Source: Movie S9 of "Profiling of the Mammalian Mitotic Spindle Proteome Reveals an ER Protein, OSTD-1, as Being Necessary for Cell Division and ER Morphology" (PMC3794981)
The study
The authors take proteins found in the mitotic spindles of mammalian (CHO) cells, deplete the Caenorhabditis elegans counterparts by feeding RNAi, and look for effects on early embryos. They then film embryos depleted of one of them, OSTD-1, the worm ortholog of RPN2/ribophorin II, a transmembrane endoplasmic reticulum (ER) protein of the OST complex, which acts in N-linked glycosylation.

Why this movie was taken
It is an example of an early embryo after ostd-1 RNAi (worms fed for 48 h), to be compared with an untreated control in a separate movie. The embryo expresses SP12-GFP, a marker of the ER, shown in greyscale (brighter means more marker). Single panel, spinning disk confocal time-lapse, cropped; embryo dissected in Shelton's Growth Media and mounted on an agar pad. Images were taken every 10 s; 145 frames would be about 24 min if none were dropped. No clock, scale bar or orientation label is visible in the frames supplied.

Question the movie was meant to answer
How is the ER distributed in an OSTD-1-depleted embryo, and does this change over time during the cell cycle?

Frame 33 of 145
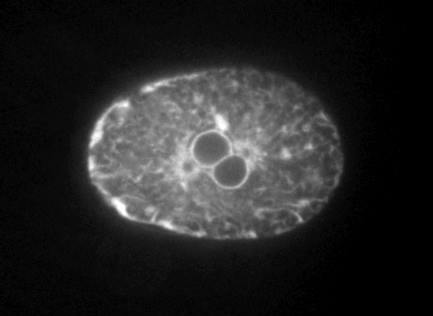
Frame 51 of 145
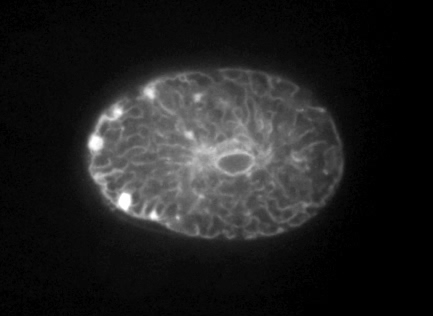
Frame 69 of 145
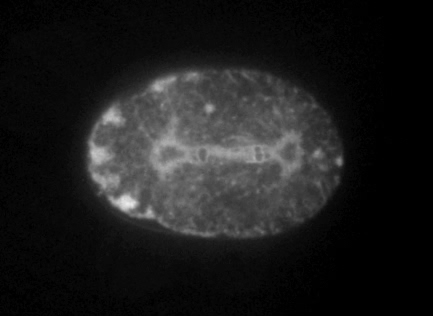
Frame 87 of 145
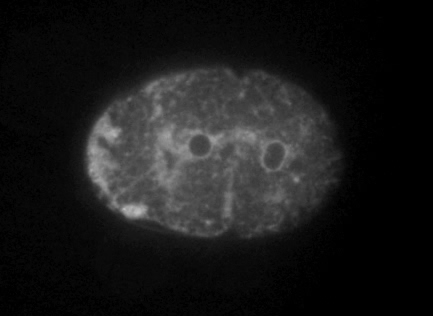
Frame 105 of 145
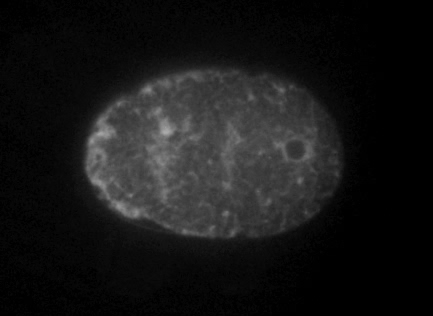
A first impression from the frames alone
Excess ER collects in heavy cortical clumps at the anterior end in both cell cycles. Seen: thick cortical ER sheets and clumps form mainly around the anterior half (frames 25-62), loosen after anaphase, and return as a polar lattice in the anterior cell before its next division (frames 132-145). The posterior cortex keeps mostly thin strands. Earlier notes record that the control has only a mild anterior bias and no such clumps. Inference: OSTD-1 loss may exaggerate an existing anterior ER polarity, perhaps because polarised actomyosin or PAR-dependent cortical binding traps surplus or misfolded ER membrane. The cause of the one-ended placement is not explained by a role in N-glycosylation.

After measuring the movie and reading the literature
ER clumps gather at the embryo's front end
When the ER protein OSTD-1 is depleted, one-cell worm embryos pile up ER in clumps under the membrane at the front end, as the authors already reported; a second build-up in the next cell cycle is seen in one of the two embryos filmed and is muddied by jumps in focus.

The cause proposed by the first reader, polarised cortex trapping surplus ER, is untested: no movie perturbs PAR proteins or actomyosin, there are no z-stacks, and the control stops before the next mitosis. The attempt to replicate the second-cycle return failed in the one other embryo available.

What is seen is a strong first-cycle phenotype. The zygote is depleted of OSTD-1, a subunit of the ER enzyme that attaches N-glycans. The pronuclei set the axis: the oocyte pronucleus starts at the left and meets the sperm pronucleus at the right, so left is anterior. From about pronuclear meeting, thick ER patches appear beneath the anterior membrane: none of the anterior shell at frames 1-9, 4.7% at 25, 8.2% at 41, with zero in the posterior third by that measure. A local baseline shows a small posterior rise too, but anterior wins in 27 of 27 frames. Patches occur in 2 of 2 depleted ER embryos and 0 of 1 control, which has only a mild anterior excess.

The cycle of loosening and return is weaker. After anaphase patches blur and dim, but the area at 1.3 times local median is unchanged from frame 61 to 106. The trough comes at frame 108, when the focal plane jumps and a nucleus appears in one frame; another jump lies at 136/137. Between them, clump area grows from 4.4% to 18.7% while posterior falls. In S10, however, the anterior measure falls and the posterior rises between its own jumps. Persistence of one set of clumps, seen in changing slices, is the more likely account.

Clumps grow mostly at fixed positions, favouring local accumulation over late transport. An anterior membrane or eggshell fault is a fair rival: membrane-marked depleted embryos show anterior folds in 2 of 2, and depleted ER embryos lack the control's anterior gap.

The source paper states the main result. Figure 4F-J is this embryo, the movie legend names anterior aggregates, and the text counts 28 of 40 (41 in the legend), persisting into the next division and unlike other ER-clumping depletions. The nearest other paper opened, on the OST subunit ribo-1, saw more cortical ER but called it mild.

Verdict: a real, published first-cycle phenotype. All that remains new is an unreplicated second rise in one embryo. Z-stacks through the second mitosis, with a membrane marker, would settle it.

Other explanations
1. Local anterior membrane/eggshell defect. For: S2 and S3 show membrane folds and a polar body pressed on the anterior; S9 and S10 embryos fill their shell while the S8 control has an anterior gap; ribo-1 embryos are osmosensitive. Against: ER clumps change compactness with the cell cycle; ER and membrane never co-imaged. About 0.3 as main cause of placement; inference, untested.
2. Lost ER-plasma membrane contact (authors' suggestion). For: transmembrane ER protein. Against: ER piles up at the cortex rather than retracting. Untested; about 0.15.
3. One persistent set of clumps, rather than dispersal and re-formation. For: clump area >1.3x unchanged over frames 61-106; trough arises at a plane jump; S10 shows no rebuild. Against: monotonic anterior rise within 108-136 in S9 while posterior falls. Slow z-drift is not excluded (the AB nucleus leaves and returns to the plane). 0.7 for persistence versus 0.3 for true re-formation.
4. Optical artefact. Against: posterior cortex in the same frames, S10 repeat. Below 0.05 for the first cycle; a substantial part of the apparent second-cycle trough.

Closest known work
Nearest: PMC3794981 (source, opened) reports the same finding from the same movie with counts; left as new is only a time course and the unreplicated (1 of 2) second-cycle rise. PMC3653792 (opened, targeted passages): ribo-1(RNAi), another OST subunit, same SP12::GFP marker, consistently more cortical ER in oocytes and early embryos, ER cycling normal, osmosensitive; described as mild, with no anterior restriction in the passages read. PMC6679585 (opened, targeted passages): normal anterior filopodia make membrane probes look clustered in the zygote; plasma membrane, no depletion. PMC3335856 (RAB-5 and PAR polarity): abstract seen in search, not opened. RAB-5/YOP-1/RET-1 ER clumps are known here only through the source paper's citation.

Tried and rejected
Transport from the posterior: the angular kymograph shows mostly fixed positions with limited local merging; not supported. Bleaching/display scaling: normalised to cytoplasm and to local median. A clean two-peak curve was downgraded once sharpness and adjacent-frame correlation placed its trough at a plane jump. Threshold dependence: the 108-136 rise holds at 1.3, 1.4 and 1.6. Replication of that rise in S10, frames 102-126 between its jumps at 101/102 and 127/128: failed (rho -0.06, -0.37, -0.71 at the three thresholds). Literature searches on normal anterior ER bias or an ER barrier in zygotes returned nothing matching; that is a limited, open-access title/abstract search.

